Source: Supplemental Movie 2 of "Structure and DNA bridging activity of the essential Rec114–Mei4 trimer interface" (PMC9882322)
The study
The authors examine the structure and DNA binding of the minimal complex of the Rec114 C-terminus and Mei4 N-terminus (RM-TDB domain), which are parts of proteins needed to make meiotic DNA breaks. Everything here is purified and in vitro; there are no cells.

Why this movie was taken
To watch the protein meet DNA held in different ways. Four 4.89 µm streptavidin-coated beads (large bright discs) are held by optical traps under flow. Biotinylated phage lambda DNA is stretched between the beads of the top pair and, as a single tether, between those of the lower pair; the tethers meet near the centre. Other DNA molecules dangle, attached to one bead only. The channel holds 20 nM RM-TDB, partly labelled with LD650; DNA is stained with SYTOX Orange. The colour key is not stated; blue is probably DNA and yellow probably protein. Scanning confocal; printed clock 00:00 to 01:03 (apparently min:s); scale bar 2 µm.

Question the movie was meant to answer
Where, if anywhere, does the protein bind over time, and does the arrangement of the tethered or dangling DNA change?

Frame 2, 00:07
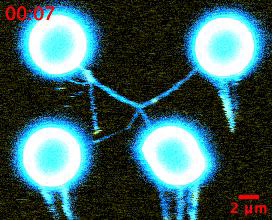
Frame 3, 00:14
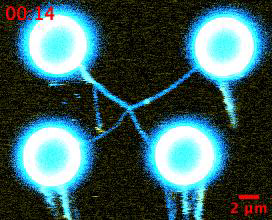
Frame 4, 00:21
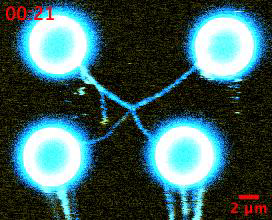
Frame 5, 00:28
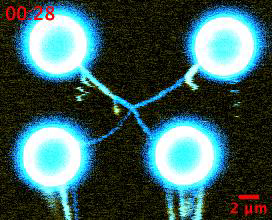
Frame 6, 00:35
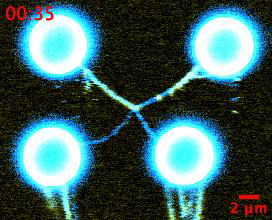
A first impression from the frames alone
A dangling DNA zips onto the held tether with protein filling the joined stretch, and the branch appears to speed up. Seen: the branch between tether and dangling strand advances toward the contact in steps of roughly 0.6, 1, 1.5 and 2 µm per 7 s, the free strand shortens, and protein signal ends near the branch each time. Inference: RM-TDB bridges two duplexes and reels one in against flow. The apparent acceleration fits falling drag on a shortening tail, so branch speed against tail length could work as a force gauge for a meiotic bridging module. Growing protein load or cooperativity could also speed it up. Four intervals are too few to separate these.

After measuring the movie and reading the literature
Meiotic protein zips loose DNA onto stretched DNA
One loose DNA strand trailing in flow becomes zipped along a stretched DNA while a meiotic DNA-bridging protein fills the joined part, as the authors already report; the strand seems to speed up, but one strand with three usable time steps cannot show why.

Untested first: no movie shows a dangling strand without protein, with a DNA-binding mutant or at another flow speed, so what drives this strand and its speed cannot be tested here.

The event itself is real, in 1 of 1 strand that can be tracked. In frame 1 a loose DNA hangs from the upper left bead and the tethers are uncoated. From frame 2 a protein-covered stretch runs from the bead along the held tether and ends near where the loose strand branches off. Protein front and DNA branch, measured separately, agree within about 2 pixels in frames 3-5 and differ by 4 in frame 2. The DNA just ahead is bright but red-dim, so this is not bleed-through. The bead hardly drifts. The strand shrinks from about 5 to 1.2 µm, then vanishes. The lower single tether stays bare.

The best explanation is the authors' own: RM-TDB coats DNA where duplexes lie together, and coating and coalignment drive each other, bundling the loose strand against flow. Their text says so, and Fig. 5c marks this branch with arrows in frames of this movie. The published version counts 5 of 8 trials. The core is therefore not new.

What I did not find discussed is speed. The branch advances 0.71, 1.13 and 1.58 µm per 7 s, close to the first reader's values; the protein front 0.28, 0.90 and 1.53 µm. Both rise, but with an error of 0.25 µm constant speed gives p=0.22 for the branch and 0.044 for the front. About 1.3 µm of tract had already formed before the slower step, while another bead still moved. The last step ends at the crossing, where protein can start by itself (21 of 23 trials).

The force gauge is neither shown nor excluded. For it, branch speed times tail length is roughly constant (0.52, 0.64, 0.49). Against it, the front gives 0.19, 0.51, 0.48, and speed follows time just as well. Tail loss exceeded branch gain by about 0.8 µm (95% 0.3-1.35), so the tail also shortens in some other way. Tip condensation is a likely but inferred reason: tip signal rises overall but unevenly.

The nearest other paper opened, on SMC compacting flow-stretched DNA, already measures changing compaction rates on single DNAs. What is left is a tentative speed-up in one strand.

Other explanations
1. Falling drag on the shortening tail sets the speed (reader's idea). For: with the automatic branch, speed x tail length is roughly constant, 0.52, 0.64, 0.49. Against: with the protein front it is not, 0.19, 0.51, 0.48; about 1.3 µm of tract formed before the slower step; time explains speed as well. About 30%.
2. Tip condensation shortens the tail too. For: tail loss exceeds branch gain by 0.84 µm (95% 0.31-1.35 with an assumed 1.5 px error); paper's tip retraction; tip red rises from frame 2 to 5 (5033 to 7225; 4224 to 7972 in a fixed box). Against: the rise is uneven (frame 4 below frame 3) and its size depends on the box; the badly fitted line-fit branch would nearly remove the length mismatch. Loss of tension in a shorter tail could do the same. About 50% as a contributor.
3. Last step partly filled from the crossing. For: bridges start at crossings in 21 of 23 trials; frame 6 protein passes the contact; only 1.2 µm of tail remained for at least 2.4 µm of front. About 50%, last step only.
4. Start-up: bead motion, protein arrival, growing load. For: bead 4 moved about 40 px. Right-arm front steps 1.4, 1.9, 2.2 µm without a visible long bare tail, but these fit constant speed at 0.25 µm error and a moving focus contaminates them. About 40% as a contributor.
5. Drift sweeping the strand: under 5%; beads are steady.
6. Bleed-through: under 3%; similarly bright DNA ahead is red-dim, and the paper shows negligible crosstalk.

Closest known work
PMC9882322 (opened, passages and figures): same movie and event; branch speed not found there.
PMC10393192 (opened, passages; its figures and supplements not available to me): published version, same claim, adds 5 of 8 trials and tip growth in 9 of 12; no branch speed in the passages searched.
PMC4725763 (opened, passages): BsSMC compacts flow-stretched DNA; bridging proteins act first at the low-tension free end and compaction rate changes during a run, often slowing near the tether point. Same: bridging work against flow, rates measured. Differs: one DNA, no zipping onto a second.
PMC13168374 (opened, passages): ComEA bridging oligomers give sub-pN force; single DNA.
PMC6433461 (opened, passages): ParB condensation blocked by force; single DNA.
PMC6881171, PMC5681504 (search abstracts only): cohesin tethers two DNAs; H-NS bridges pulled apart.
Left as new: only a tentative rise in branch speed in 1 strand.

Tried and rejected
First automatic tail trace ran into the lower-left tether in frames 2-3 and picked bead haze for the branch. Straight-line branch fit failed in frame 5 (residual 1.35 px). I first rejected a speed = constant/tail length law from the protein front; the better automatic branch fits it roughly, so that rejection is withdrawn. Force from drag not computed: no flow speed found. Media-2 fork speed not taken: overlapping tethers and a fluctuating fan. Nine literature searches found no direct match beyond the source paper.

